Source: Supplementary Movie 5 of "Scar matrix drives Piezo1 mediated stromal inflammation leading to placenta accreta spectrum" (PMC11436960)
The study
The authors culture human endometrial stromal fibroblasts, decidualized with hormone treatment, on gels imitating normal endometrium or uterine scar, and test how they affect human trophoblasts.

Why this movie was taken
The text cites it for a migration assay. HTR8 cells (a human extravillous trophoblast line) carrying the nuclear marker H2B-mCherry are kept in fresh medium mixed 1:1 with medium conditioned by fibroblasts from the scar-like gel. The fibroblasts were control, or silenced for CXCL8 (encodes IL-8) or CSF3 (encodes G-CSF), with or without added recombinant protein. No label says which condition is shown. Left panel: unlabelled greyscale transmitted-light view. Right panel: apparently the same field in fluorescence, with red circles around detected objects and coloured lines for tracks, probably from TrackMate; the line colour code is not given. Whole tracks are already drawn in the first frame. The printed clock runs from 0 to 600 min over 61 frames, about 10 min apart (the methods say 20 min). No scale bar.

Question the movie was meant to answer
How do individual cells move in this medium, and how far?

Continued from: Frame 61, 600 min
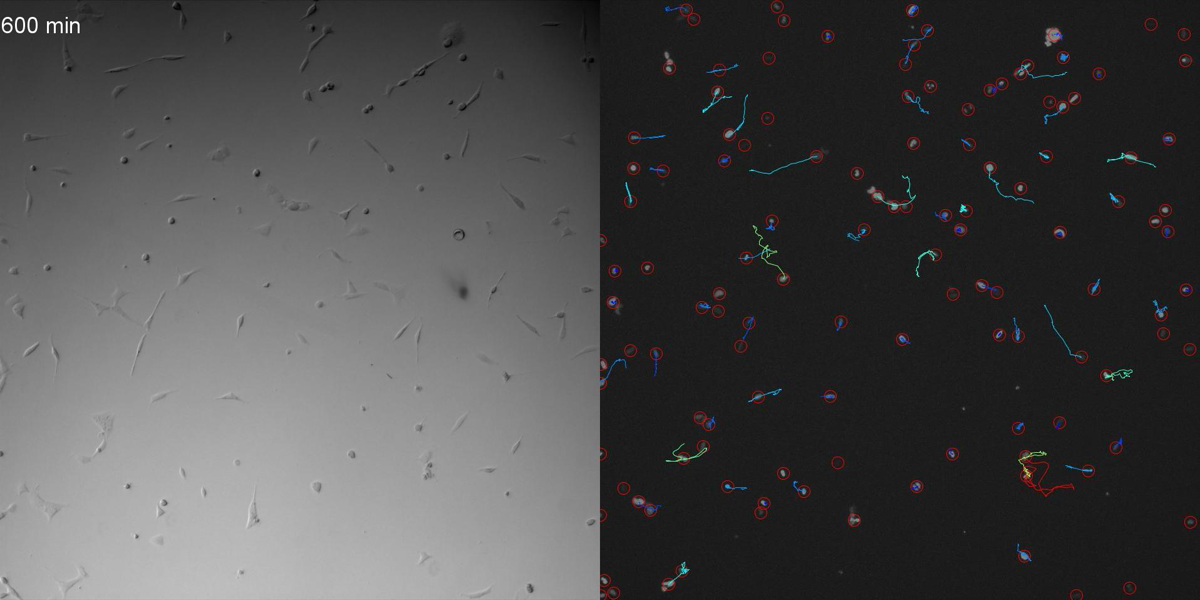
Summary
HTR8 trophoblasts crawl by gripping the substrate, polarizing, pushing a front outward and then pulling the nucleus and rear after it. Here stromal secretions reach them through the mixed-in medium, with no imposed gradient. At 0 min many cells were compact; by 90 min more had spread into spindles. Faster cells then advanced in bouts, while others paused, reversed or never left their start. Cells also divided throughout: at least six rounded cells split, in the upper left near 60 min, the lower left near 190, just above the centre near 420, near the top right at 440, near the right edge at 460 and in the upper right at 560. The cell above the centre was drawn into a group by a thin thread while rounding for mitosis, and its daughters joined a short chain that steered until 600 min. Others died: one cell right of centre, round from the start, blebbed, swelled and marginated its chromatin after 460 min, and a clump above the centre held spotted chromatin. Actin, myosin and integrin roles are inferred from other cells; none was labelled.

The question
Partly answered. The cells move individually, in uneven bouts, and most go almost nowhere: among nuclei that could be followed for most of the recording, the median net gain was about one nuclear diameter or less. The most directed cells gained roughly eight to nine diameters in ten hours: one right of centre travelled mainly between 90 and 480 min, and one in the upper left mainly between 300 and 600 min. The greatest traveller seen, a broad, flat cell in the lower right, covered more than twenty-five diameters but ended about three from its start. Comparing 0, 90, 320, 480 and 600 min shows this best. Absolute distance and speed remain unknown without a scale bar, and the printed interval disagrees with the methods. Divisions, pulling by neighbours, merged or missed detections and passive drift all add displacement that is not crawling. Without a condition label or control, the movie cannot show effects of IL-8 or G-CSF.

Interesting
First, crawling cells twice picked up small dark bodies and carried them: in the lower left, a cell that had collapsed at 10 min was towed from about 300 min, and in the lower right a stationary body travelled with the roaming cell from about 360 min. They may be sticking to, or engulfing, dead cells; many normal tissue cell lines can phagocytose dead cells (PMC6695441). Sure of the carrying, unsure of uptake; use a death dye, a pH-sensitive corpse label and confocal sections.

Second, a broad, flat cell near the top right held a compact group of several nuclei within one outline from 0 to 600 min, and a neighbour divided against its edge. A multinucleate cell is now likelier than an aggregate. Moderate confidence; membrane labelling would decide.

Third, rounding had at least three outcomes: division and rapid respreading, flattening without resolved daughters near the bottom left, and death right of centre. Each interrupts migration differently. Fairly sure of the outcomes; combine a cell-cycle reporter, a death dye and faster imaging. H2B-mCherry also brightened overall while background stayed steady, from reporter build-up or from nuclei flattening into focus, so detection may improve with time.

